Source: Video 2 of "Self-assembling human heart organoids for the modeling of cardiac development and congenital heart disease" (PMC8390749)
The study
The authors grow human pluripotent stem cells as suspended aggregates in round-bottom ultra-low attachment 96-well plates and steer them towards heart tissue by switching Wnt signalling on, off and on again with small molecules (CHIR99021, Wnt-C59, CHIR99021). They then examine the structure, cell types and function of the resulting organoids.

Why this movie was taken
It is one of three movies (1-3) cited together in the basic description of living organoids in culture. It appears to be a single-panel, unstained transmitted-light (brightfield) recording, with no fluorescent marker, so grey levels show only how much light passes through. The text does not say which cell line this organoid came from, and its exact age is unsure: the movies are cited in a passage covering culture from about day 6 up to 8 weeks. No drug or disease condition is mentioned. The frame interval, total duration and length of the white scale bar are not stated, and no clock is printed.

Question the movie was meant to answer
Does the organoid show any movement of its own during the recording and, if so, where and with what timing?

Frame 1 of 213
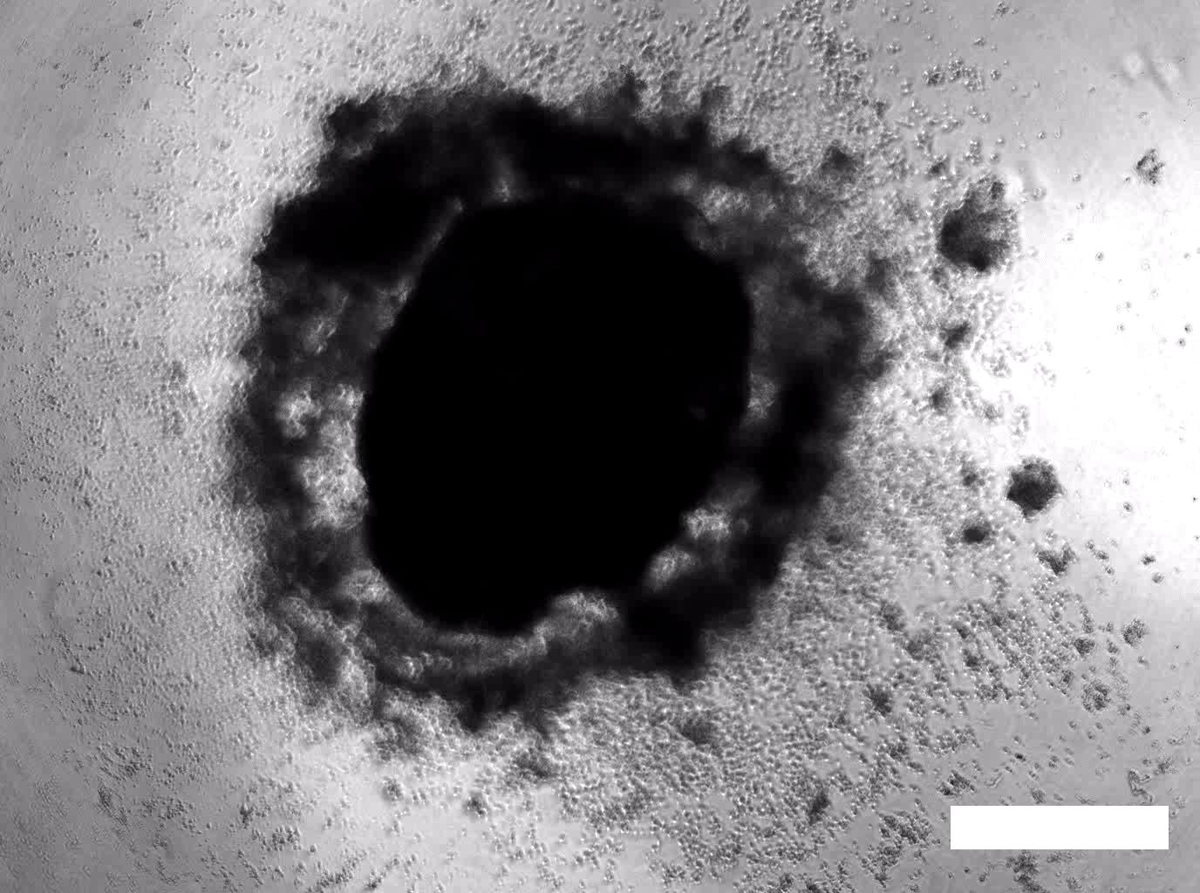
The system is a human heart organoid, a suspended ball of pluripotent stem cells driven toward heart tissue by Wnt pulses. Switching Wnt on pushes cells into mesoderm, blocking it favours cardiac progenitors, and the second activation is known from this protocol to promote epicardial lineages. In such tissue, immature cardiomyocytes typically depolarise spontaneously. Calcium enters, triggers more release from internal stores and makes the sarcomeres shorten, while gap junctions pass the excitation between neighbours so that the tissue can beat as one. The movie asks whether this organoid moves by itself, where, and with what rhythm.

Here the organoid is a compact, roughly oval body with a mostly smooth, sharp border and one shallow indentation, so its cells are holding together as a cohesive tissue. It is too thick to pass light, so any chambers or myocardial layers inside stay hidden, and contraction would have to show at its edge. A ragged collar of clumped material surrounds it, with many single round cells and small clusters beyond. These were probably shed during aggregation and differentiation, some dead, and settled in the curved well. Material touching the organoid could be tugged passively. One still cannot tell whether the tissue is relaxed, contracted or quiescent.

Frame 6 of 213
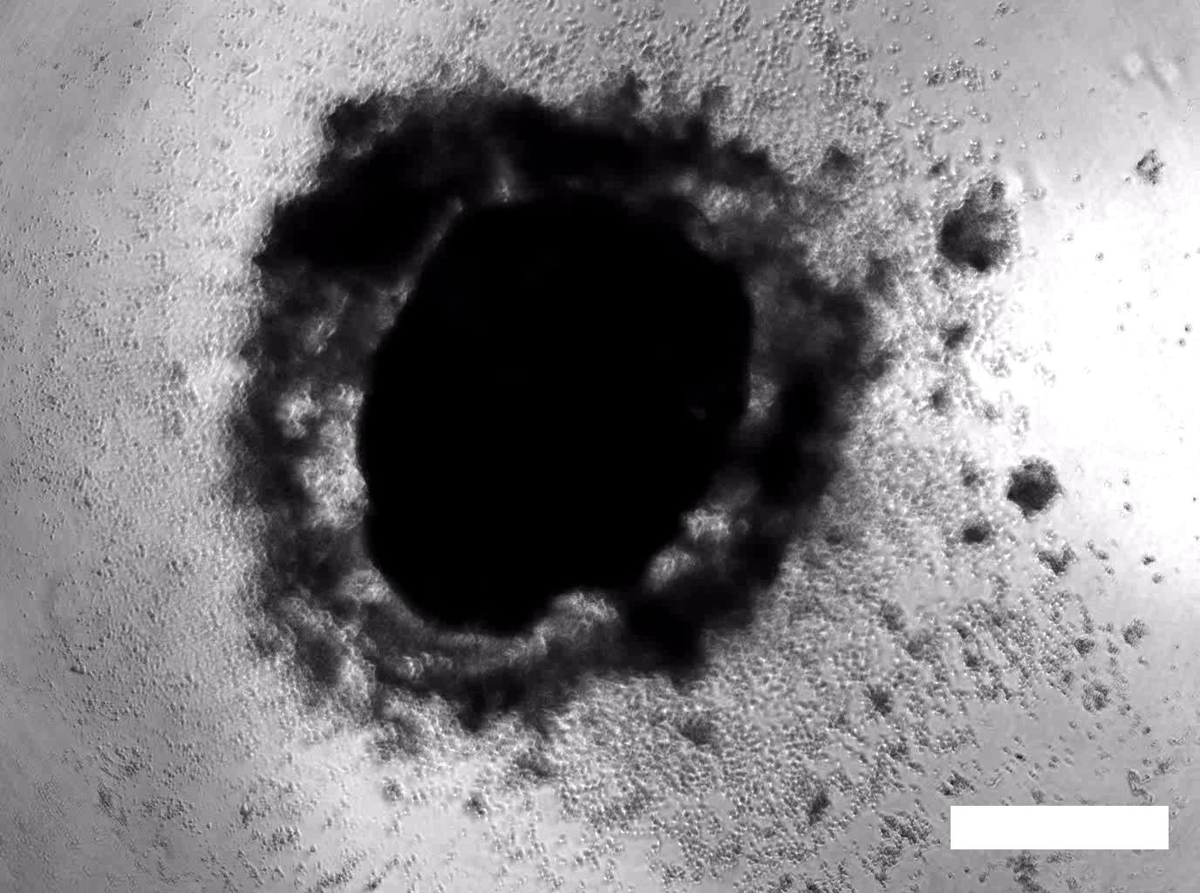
The organoid stays mechanically still over these first six frames. Its edge, including the shallow indentation and the side facing the brighter gaps in the collar, holds the same outline, and the attached collar and loose cells keep their places, so nothing is pulling on them and no medium flow or drift is carrying them.

This stillness fits cardiomyocytes at rest between beats, with calcium pumped back into stores or out of the cell and the sarcomeres relaxed, while any pacemaker-like cells slowly depolarise toward threshold. It fits a non-beating tissue equally well, and because the frame interval is unknown, the pause cannot be turned into a rate. Shortening deep inside the opaque mass could also go unseen if it did not reach the border. For now this outline is a useful resting reference: a real beat should displace the edge and then return it, probably tugging the adjoining collar while distant loose cells stay put.

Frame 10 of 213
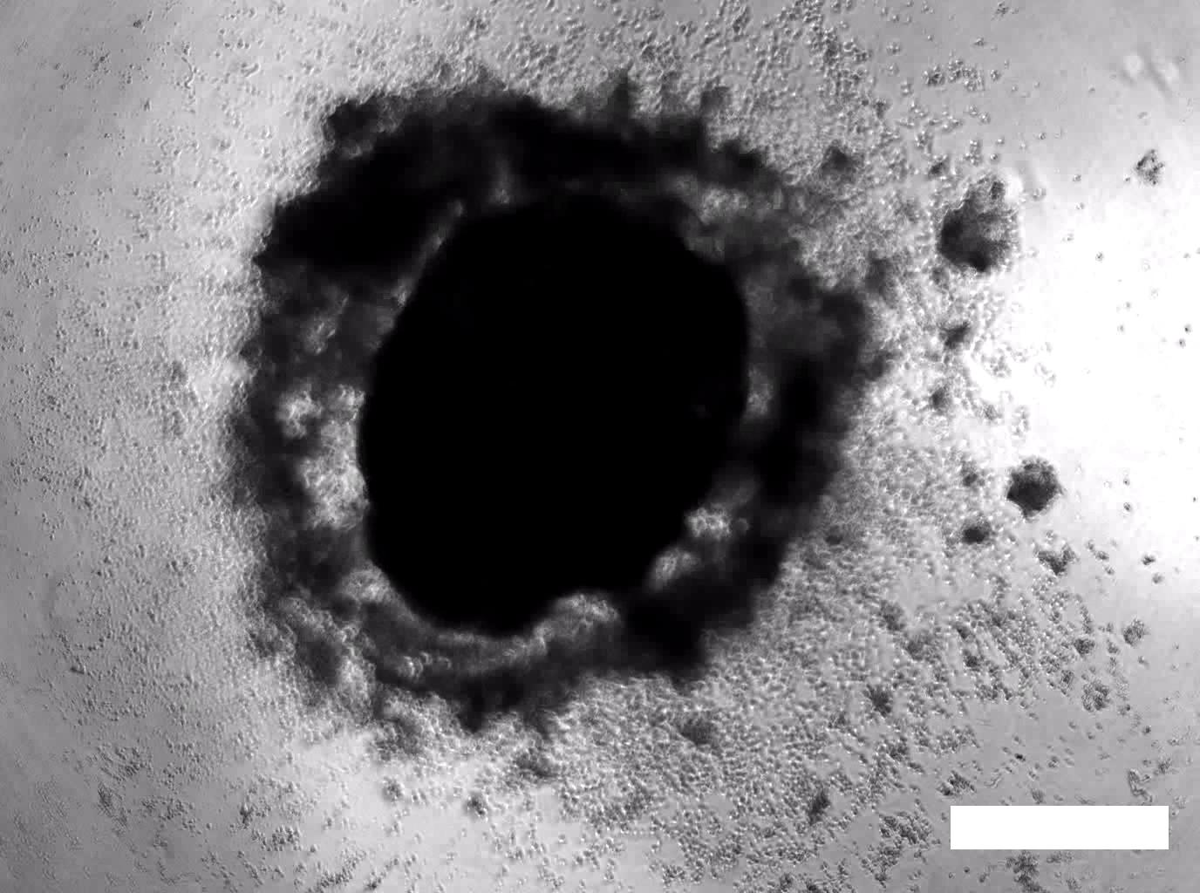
The organoid shortens, and the pull is not confined to one side. It starts at frame 8 almost together on two borders: the opposite flank with the border beside the indentation, and the part of the cluster-facing flank nearer the indentation. The opposite flank is nearly back out by frame 10, while the shoulder of the cluster-facing flank and the end under the thickest collar reach their greatest inward shift at frames 9 to 10. Meanwhile the border between the indentation and the cluster-facing flank bulges slightly outward. Loose cells stay in place, so neither drift nor medium flow explains this. Each pull is only about one per cent of the body's width, but well above the variation at rest.

This fits cardiomyocytes entering contraction: calcium rises, myosin pulls on actin, and junctions carry force to the surface. A closed, incompressible body squeezed at some borders would probably be pushed out where it yields. The short lag could mean excitation spreading through the tissue, or borders of different stiffness and collar load giving way in turn; the dark interior hides which. A one-way settling of the tissue is excluded only if every border returns.

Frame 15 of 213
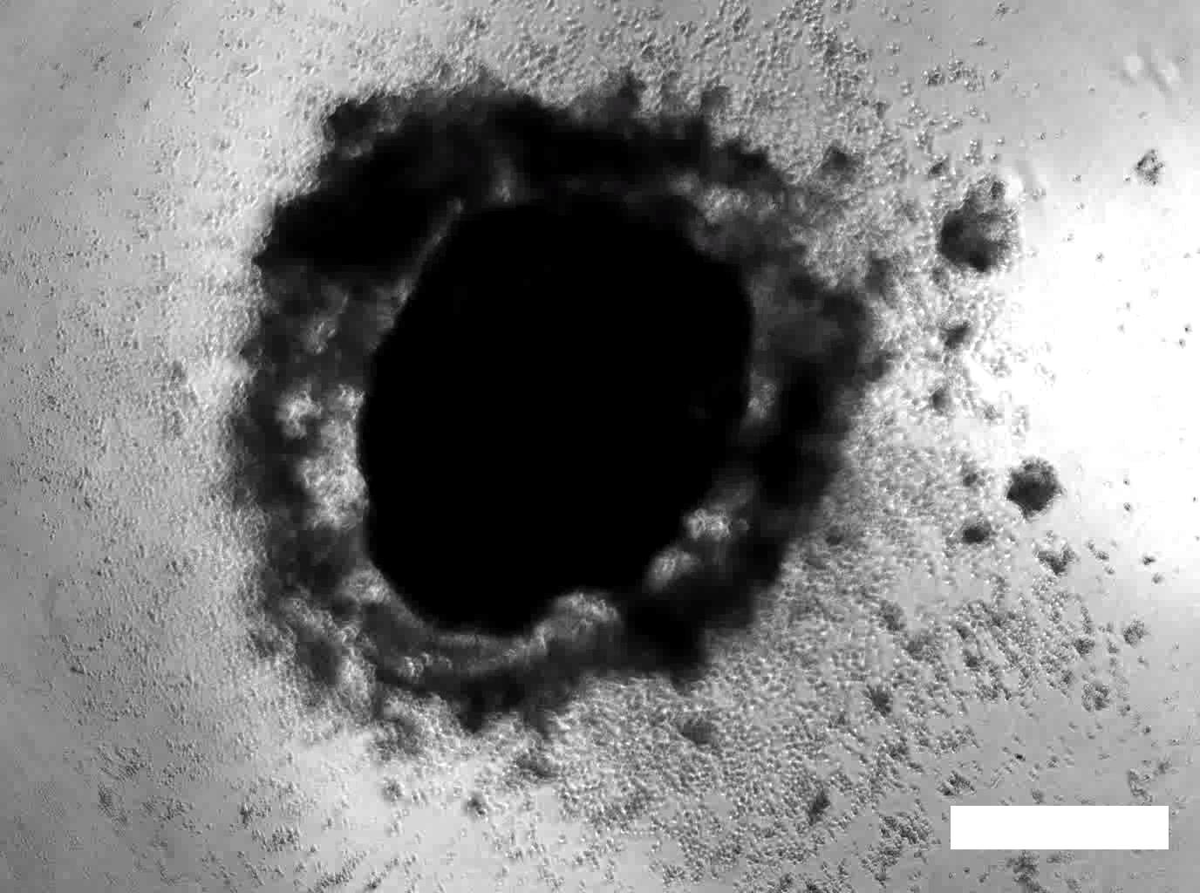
The organoid is relaxing after a first contraction. The opposite flank was nearly back by frame 10; now the cluster-facing shoulder and the end under the thickest collar follow, most of the way by about frame 13, and then largely hold still through frame 15. The bulge between the indentation and the cluster-facing flank sinks back over the same frames. Detached clusters and loose cells do not move, so the tissue itself is changing shape. This return rules against the one-way settling I left open at frame 10 and favours a beat.

Underneath, cardiomyocytes are probably clearing calcium, with SERCA pumping it back into internal stores and the sodium-calcium exchanger expelling it. Myosin then releases actin, and elastic recoil of the sarcomeres, matrix and perhaps the adjoining collar restores the outline. The later return on the collar side could reflect later activation, slower relaxation or extra load there. Only one cycle has been seen, so repetition is needed to establish a rhythm.

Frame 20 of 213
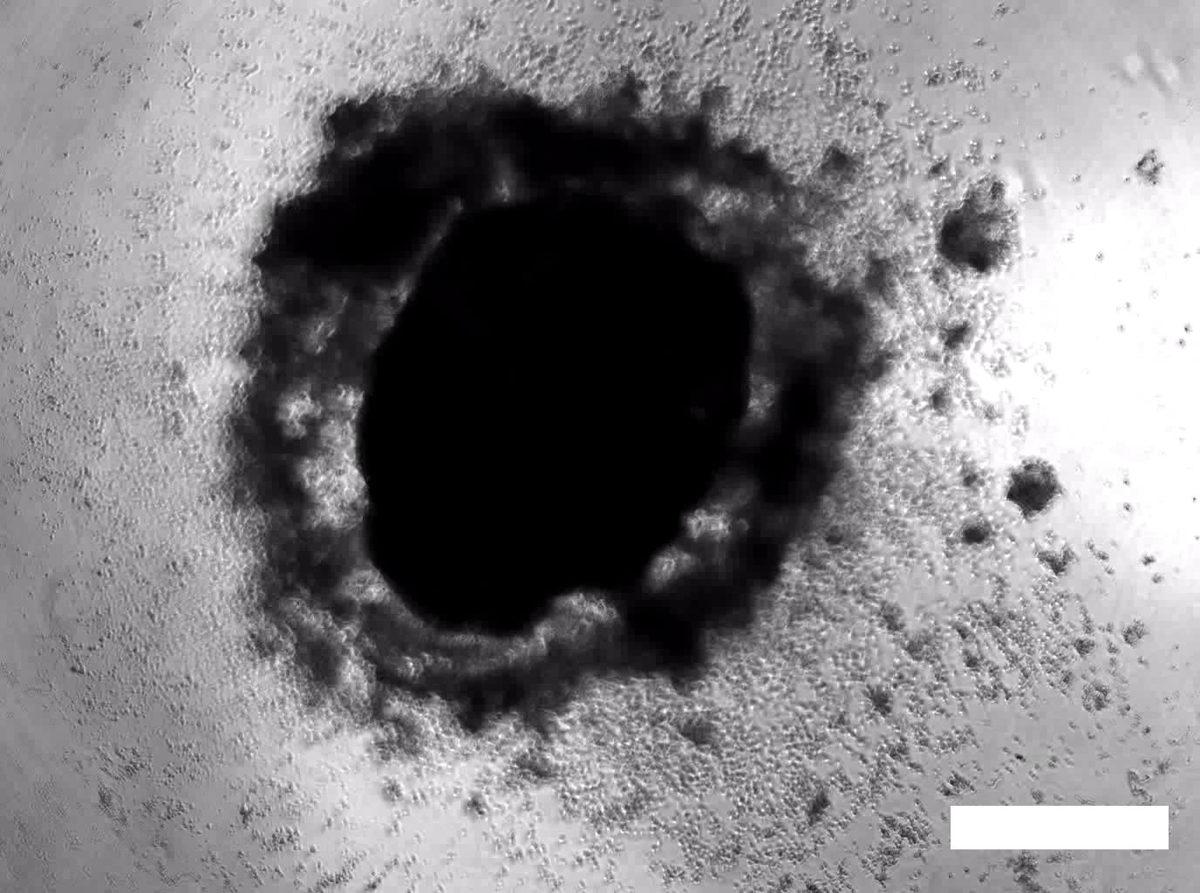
The organoid is resting again: from frame 15 to frame 20 its whole border holds still, including the flank and shoulder that drew in and came back out earlier, and the collar and loose cells keep their places. The shoulder has neither crept further outward nor begun a second inward pull, so the recovery was essentially complete by frame 15. A brief excursion followed by a stable outline is what a single twitch would leave, and it makes slow settling less likely still.

If this is the pause between beats, the cardiomyocytes' cytosolic calcium is probably low, their sarcomeres are relaxed, and ion channels are recovering while any pacemaker-like cells drift back toward threshold. Brightfield shows none of that electrical activity. The pause also gives no rate, because only one small excursion has been seen; a second one at the same flank is still needed to show rhythm.

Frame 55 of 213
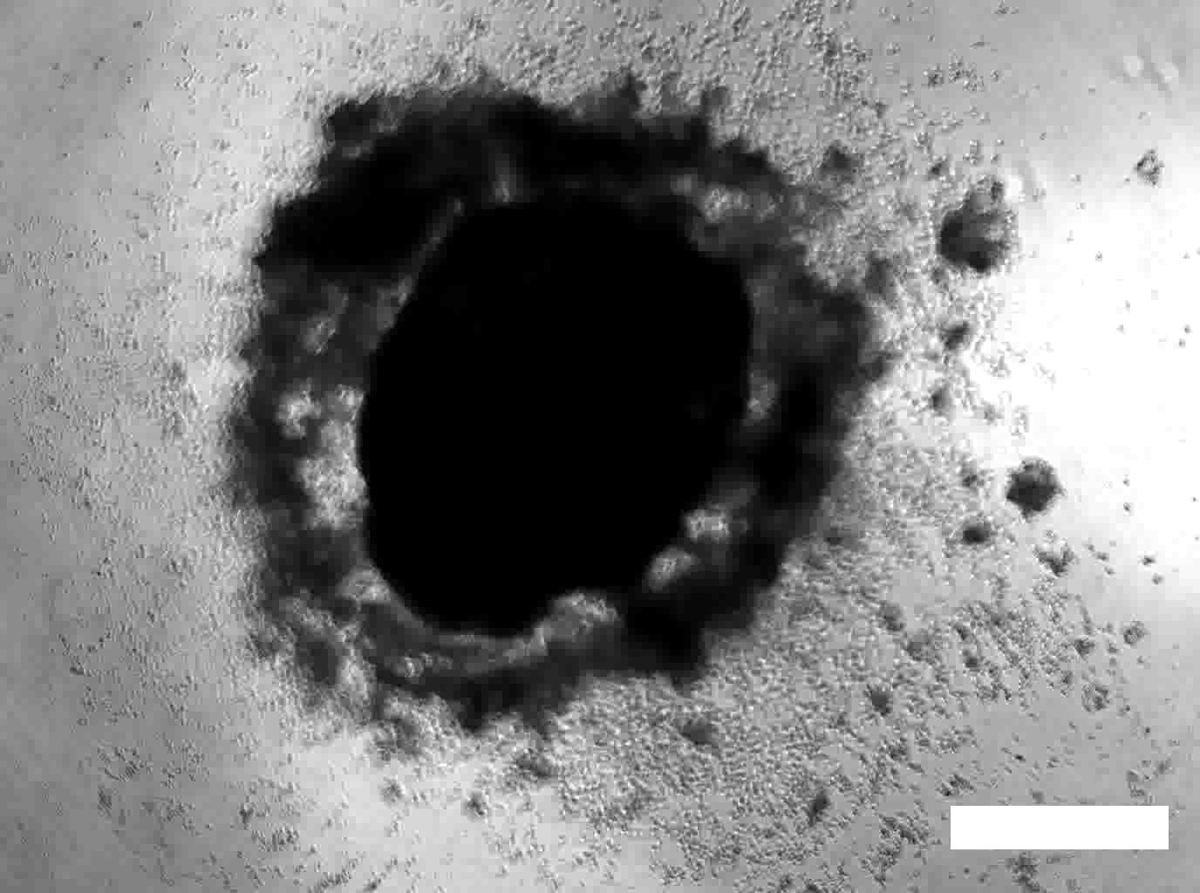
The organoid beats repetitively and regularly, with no net change in the tissue. Between frames 20 and 55 it contracts twice, starting at about frames 26 and 44 and peaking near frames 28 and 46. With the first beat this makes three, about 18 frames apart. Each follows the same pattern: the opposite flank and the part of the cluster-facing flank nearer the indentation draw in first, the shoulder and the end under the thickest collar follow one to two frames later, and the border between indentation and cluster-facing flank bulges outward. By frame 55 every border is back at rest, and the loose cells have held their places.

A steady interval without any outside cue points to pacemaker-like cardiomyocytes that drift back to threshold at a constant pace, probably recruiting the same muscle through gap junctions each time. Full recovery suggests that calcium is cleared between beats and that elastic tissue resets muscle length. The repeated order makes chance variation unlikely, but does not show whether it reflects conduction or stiffness.

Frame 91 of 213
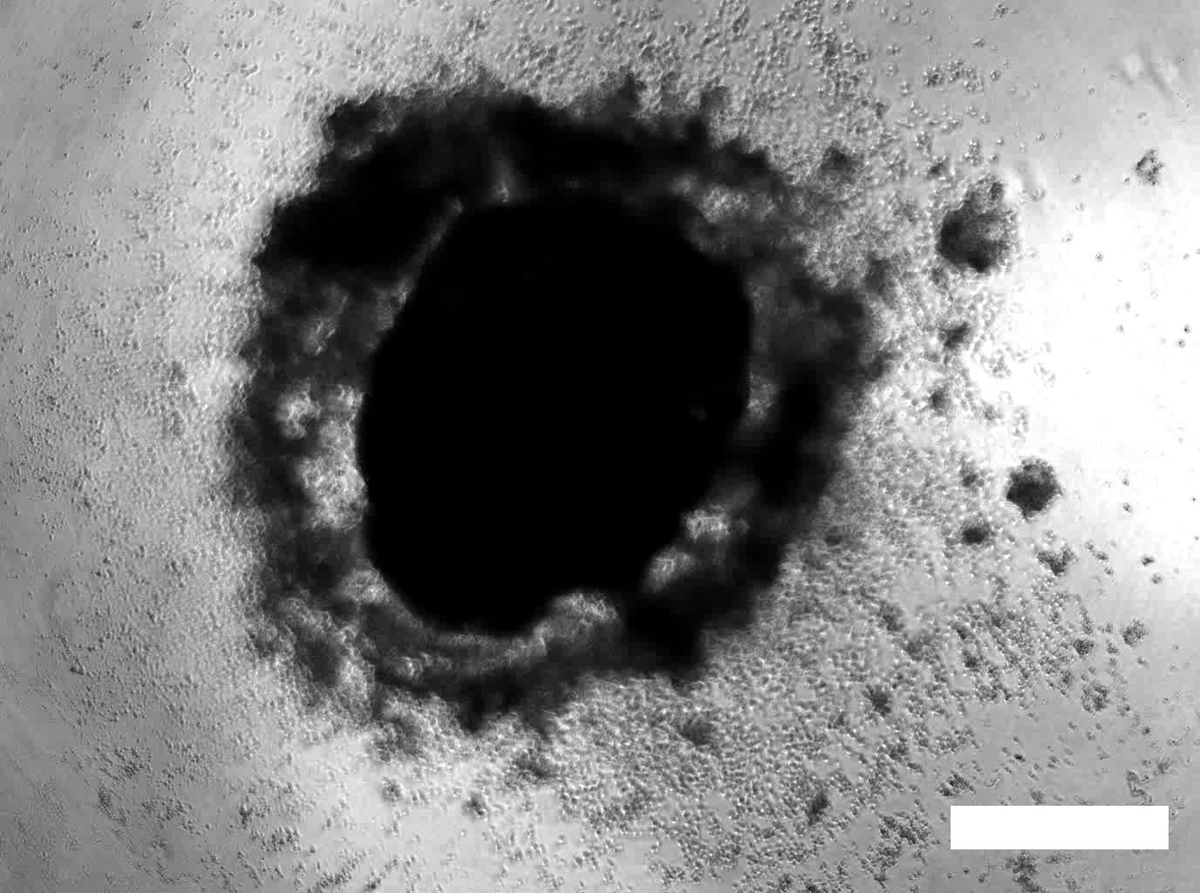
The organoid keeps beating and returns to the same resting form, so beating leaves no lasting shortening, swelling or displacement. Between frames 55 and 91 it contracts twice, peaking near frames 64 and 82, and rests between them, with its shoulder full from about frame 72 to 80. Both beats again draw in the opposite flank and the cluster-facing flank within about a frame, then the end under the thickest collar, while the border between indentation and cluster-facing flank bulges outward. By frame 91 every border is back; the crisper edges there come from image compression, not a tissue change.

These beats follow the earlier ones at 18 to 19 frames, so five consecutive beats now share one interval. Such regularity suggests a steady pacemaker among the cardiomyocytes rather than several competing sites, which would probably scatter the timing. Movement on opposite sides suggests either muscle widely distributed around the body or one contractile region deforming the whole; the opaque interior hides which, and where excitation starts.

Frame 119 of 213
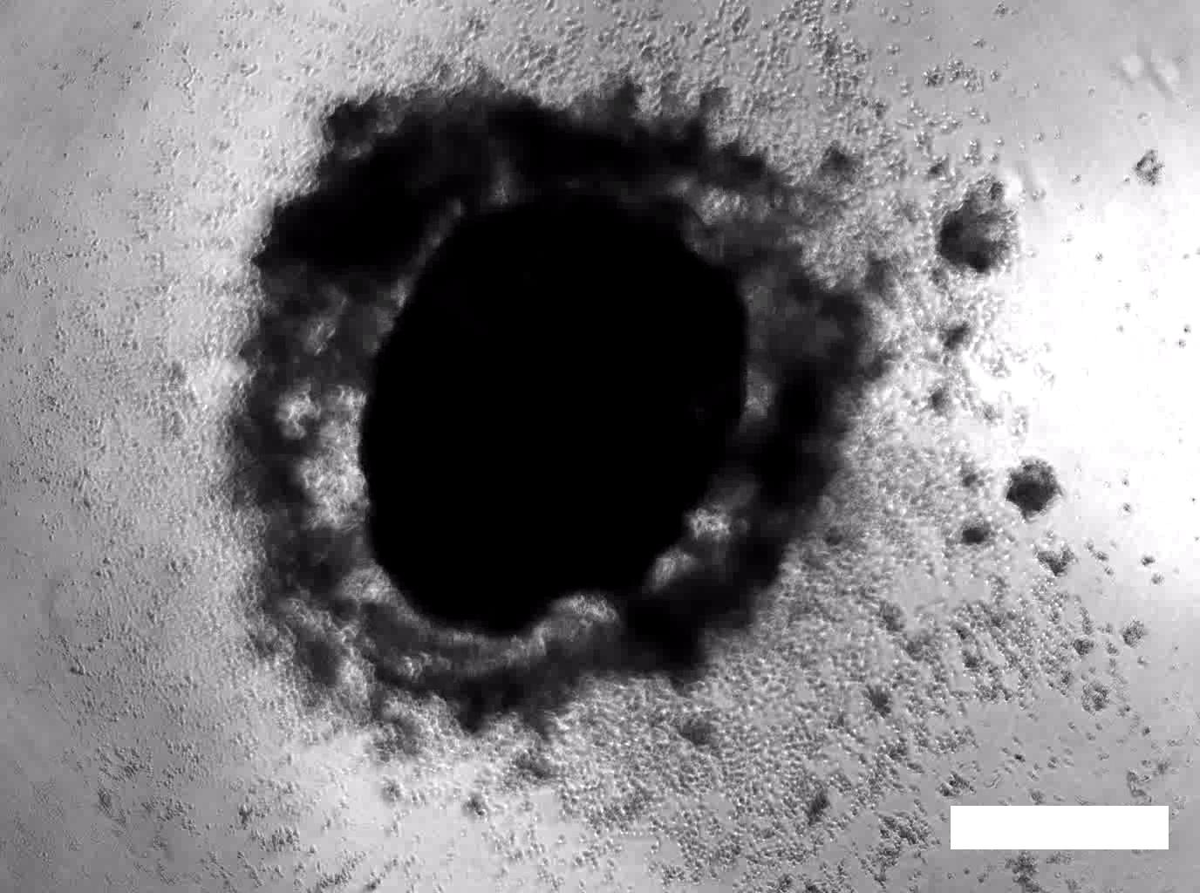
The organoid is deep in another contraction at frame 119, and its beats keep a regular spacing of about 18 to 19 frames. One full beat begins at frame 99: the opposite flank and the part of the cluster-facing flank nearer the indentation draw in first, the shoulder is furthest in at frame 101, and the tissue is nearly back by about frame 105. It holds its full outline through frame 117. At frame 118 both flanks pull inward again, and by frame 119 they are near their full shift, while the end under the thickest collar has only begun to move. The loose cells stay still.

A quick inward pull followed by a long rest fits rapid, well-coupled excitation. Calcium release probably engages many sarcomeres within a frame or so, with gap junctions spreading the signal. Calcium is then cleared, and pacemaker-like cells drift back to threshold, setting the interval. The matching shape at each contraction suggests that the same muscle is recruited each time, although the border cannot show how the hidden interior takes part.

